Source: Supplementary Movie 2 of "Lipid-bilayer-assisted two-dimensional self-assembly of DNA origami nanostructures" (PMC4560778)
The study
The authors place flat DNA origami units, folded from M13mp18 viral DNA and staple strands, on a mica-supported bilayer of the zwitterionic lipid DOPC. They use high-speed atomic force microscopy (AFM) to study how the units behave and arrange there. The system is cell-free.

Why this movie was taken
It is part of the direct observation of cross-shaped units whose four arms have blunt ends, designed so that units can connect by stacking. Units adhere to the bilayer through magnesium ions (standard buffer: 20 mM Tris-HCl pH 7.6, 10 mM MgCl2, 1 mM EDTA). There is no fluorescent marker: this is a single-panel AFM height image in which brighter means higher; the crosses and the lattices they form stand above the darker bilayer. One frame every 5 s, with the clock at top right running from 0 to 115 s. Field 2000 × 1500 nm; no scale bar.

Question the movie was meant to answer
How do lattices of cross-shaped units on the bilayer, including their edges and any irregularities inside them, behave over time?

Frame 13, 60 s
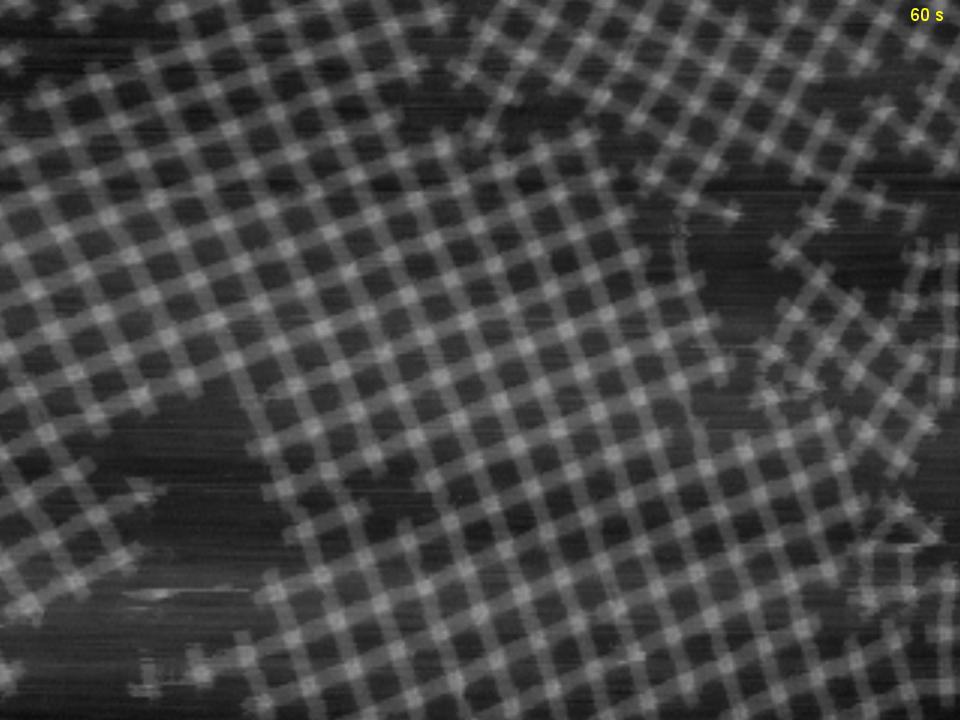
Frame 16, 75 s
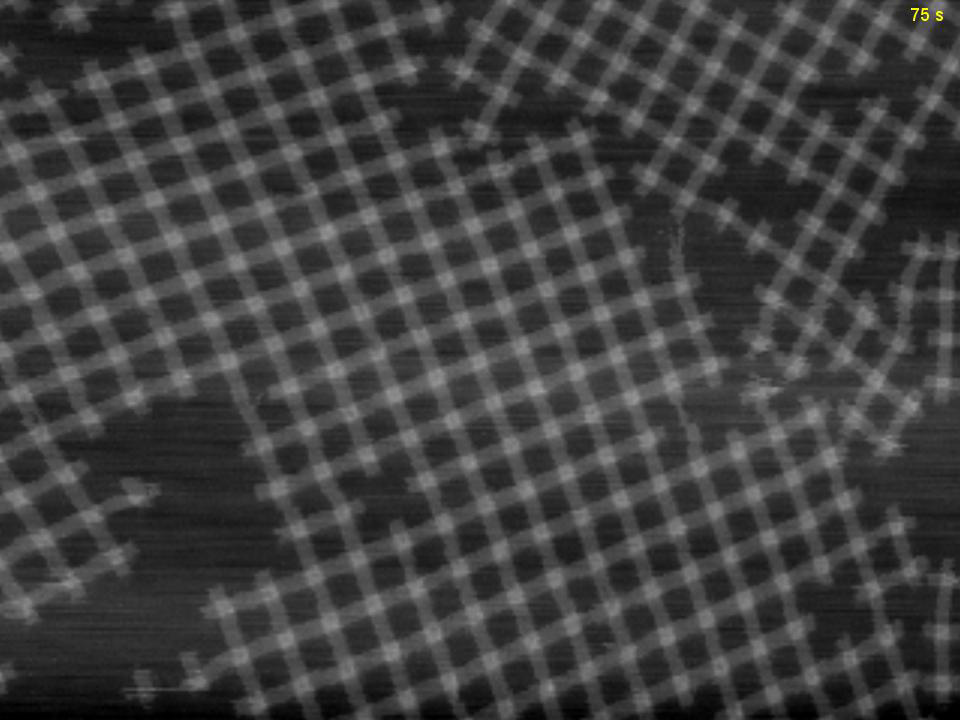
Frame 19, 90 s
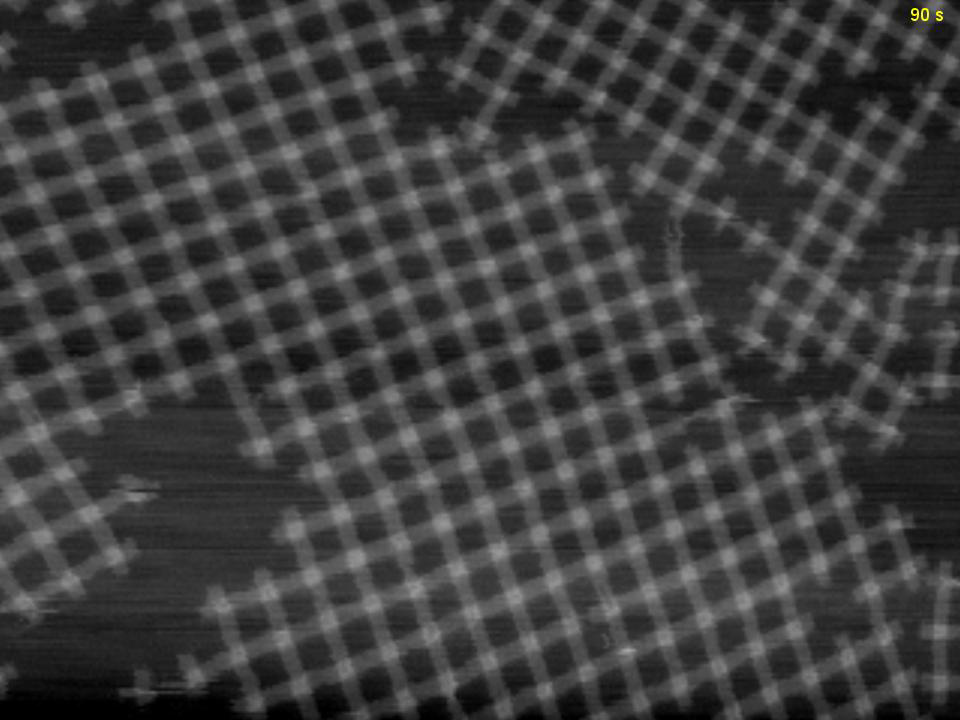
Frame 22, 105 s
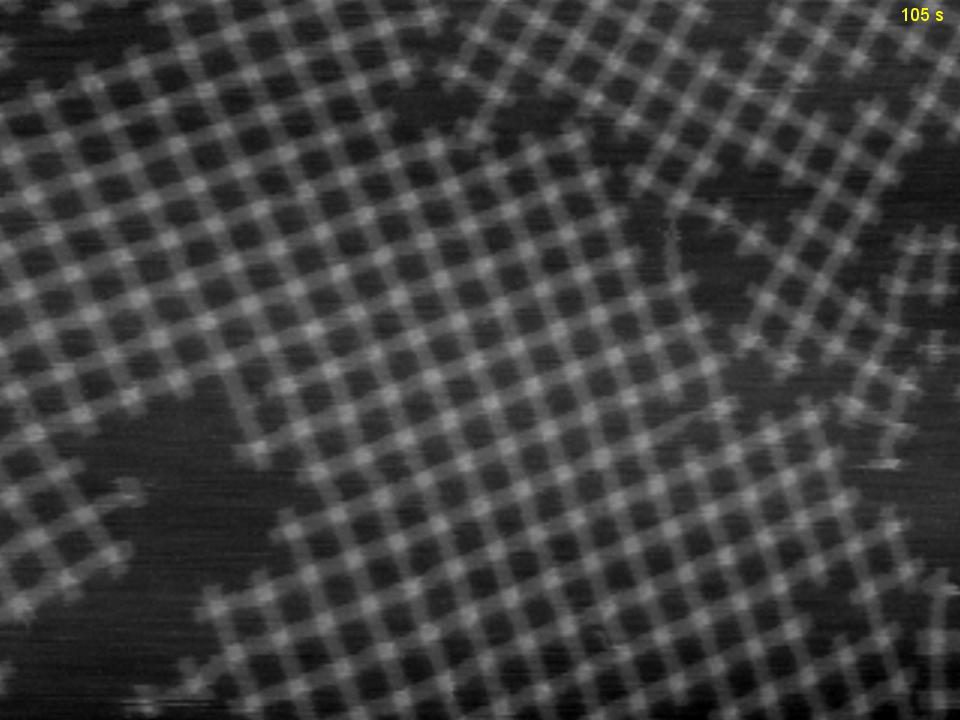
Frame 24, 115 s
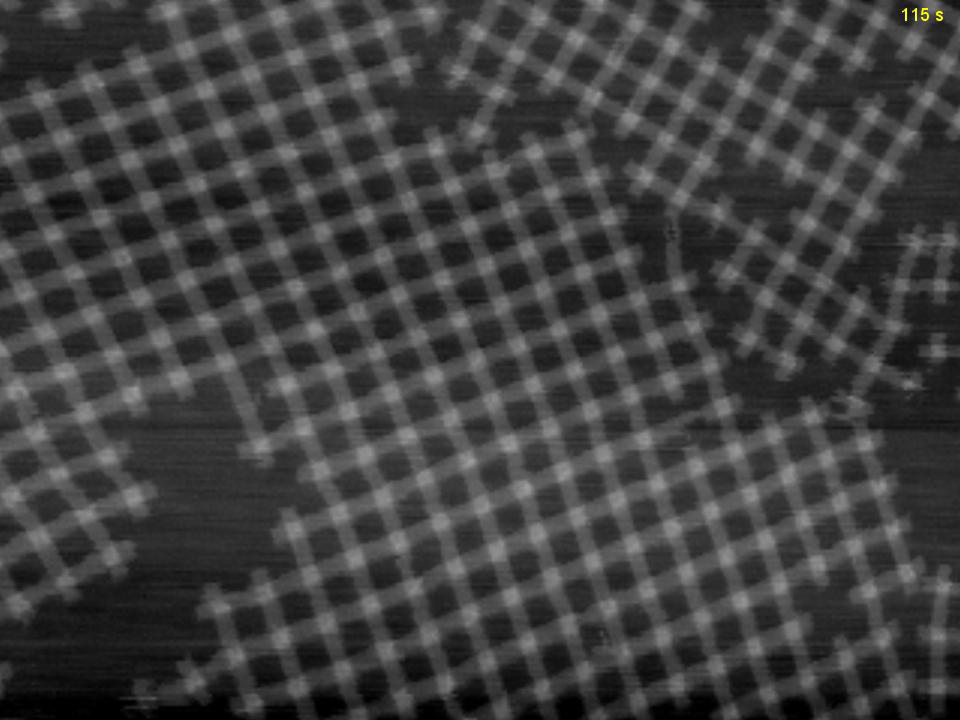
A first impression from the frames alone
An enclosed vacancy fills only when its wall opens, so the defect is passed to the edge. Seen: the vacancy stays open for about 80 s while edges a few repeats away gain and lose units. At 80 s the wall loosens and streaks. At 85 s the outer wall cross is gone and a smeared unit lies in the vacancy, and at 90 s it is a regular four-neighbour node. Inference: healing may be limited by access, with bonded arms fencing the site. A wall unit may also have hopped inward, which would be vacancy diffusion to the free surface, as in atomic crystals. The wall cross had three neighbours, so its loss also departs from the simple rule that poorly connected units leave first.

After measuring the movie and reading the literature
Lattice hole filled as nearby edge tile vanishes
In one event, a one-tile hole in a DNA-origami sheet that had stayed empty for about 80 seconds was filled within 5 seconds of a nearby edge tile vanishing as the scanning tip crossed it; the authors already report this, and the tiles directly around the hole were in place in every image, so no open wall was seen.

What cannot be tested comes first. No unit is labelled, frames are 5 s apart, and imaging force was not varied, so who filled the hole and why the edge unit left remain inference from one event.

The event is real. A single missing cross stays empty in frames 1-17 and is filled from frame 18; one edge cross is present in frames 1-17 and gone from frame 18 on. A complete but tilted cross lies in the hole at 85 s and is aligned by 95-100 s. An internal hole has been exchanged for an edge notch.

The proposed opened wall does not fit. The lost cross is two cells across and one up, about 213 nm away, and is not a neighbour of the hole. The four neighbours and the diagonal unit beside them are detected in 24 of 24 frames. An opening shorter than 5 s cannot be excluded. Nor is a three-neighbour loss unique: another is seen in frame 3.

The 80 s streak is one or two scan lines thick and runs about 205 nm from the edge cross to the corner of the hole. Below it the cross is whole; above it its arm is gone. Baseline jumps suggest upward scanning, so the cross probably left during that line. To test whether such cuts are common I viewed all 26 automatic departures. Of 10 I judged to be attached crosses, 5 are cut at a scan line and 5 are not; about 12% would be expected if losses ignored the tip. This supports tip-linked loss for some units, but the sorting was not blinded, two cut cases may be one event, and half the losses speak against a general rule. Movie 1 adds one cut four-neighbour unit.

That unit's site then stays empty in 48 of 48 frames, 110-345 s. This agrees with slow filling of enclosed sites, but it is one case.

The source paper already reports the main result. Its text and Fig. 3c mark this hole and this edge unit and say the edge monomer jumped into the defect; it also notes the unfilled Movie 1 defect. Fig. 2 and Supplementary Fig. 2 are static. Later reviews repeat the healing, and tip disruption of bonds on origami is known. What is left is a caution: this published example of repair coincides with a loss cut at a scan line, and crosses a wall that looks intact.

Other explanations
1. Access gating (fills only when its wall opens): about 10%. For: this hole unfilled about 80 s, and 1 of 1 interior hole in Movie 1 unfilled at least 235 s. Against: 0 of 24 frames show any of V's four neighbours or LT missing, and the lost unit is not a neighbour. Untested: an opening and reclosing inside 5 s.

2. Stepwise vacancy diffusion (L or LT moves in, A backfills): about 10%. For: same net result. Against: needs two or more hops in 5 s; 0 intermediates imaged.

3. Unrelated free unit from bay or solution: about 25% (within the 30% that the filler is not A, with rival 2 taking the rest). For: mobile streaks in the bay; the authors invoke bulk filling for one Movie 5 defect. Against: one fill in about 85 s gives about 6% per 5 s interval (rough inference from n=1), and the streak joins A to the hole.

4. Imaging artefact or splice: below 2%. Occupancy is stable for 17 frames before and 7 after; drift at most about 20 px overall; no repeated frames.

5. A three-neighbour loss breaks a weakest-leaves-first rule: not supported, not properly testable. Automatic rates are z=1 13/507, z=2 5/426, z=3 8/785, z=4 0/3376, but viewing showed false nodes and neighbour miscounts in the rotated domain. At least one other clean three-neighbour loss exists (frame 3, 613,241).

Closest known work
PMC4560778 (opened): nearest, the source. Same event and same edge-monomer origin. Left over: lost unit not adjacent to the hole, wall intact in every frame, loss cut at a scan line.

PMC7496922 (opened, passages): HS-AFM tips break streptavidin-biotin on origami, probably by lateral force. Same kind of tip effect; different bond, no lattice units.

PMC9268156 (opened, passages): review; defects in the grid repaired by supplemented origami. No edge-to-vacancy geometry or tip analysis.

PMC9853508 (opened, passages): review; healing of point defects by free monomers on DOPC, and annealing of point and line defects on mica. No such hop.

PMC12058615 (not opened, abstract opening only): HS-AFM of hexagonal lattice assembly on mica.

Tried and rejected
Wall opening as gate: not seen in 24 of 24 frames. Strip drift for scan direction: uninformative. Native line count from spectra: no clear cutoff; 320 x 240 is the typical value in Methods. Automatic streak counting failed twice: the first version missed the known streak, the second flagged very many arm edges, so no claim that the 80 s streak is unique. Neighbour-number rates: false nodes (for example 407,255 and the thin strand near 240,680) and miscounts in the rotated domain, so no rate law claimed. My first draft chose two cut losses as support; viewing all 26 departures gave 5 cut and 5 uncut attached losses, and the claim is narrowed to that count.

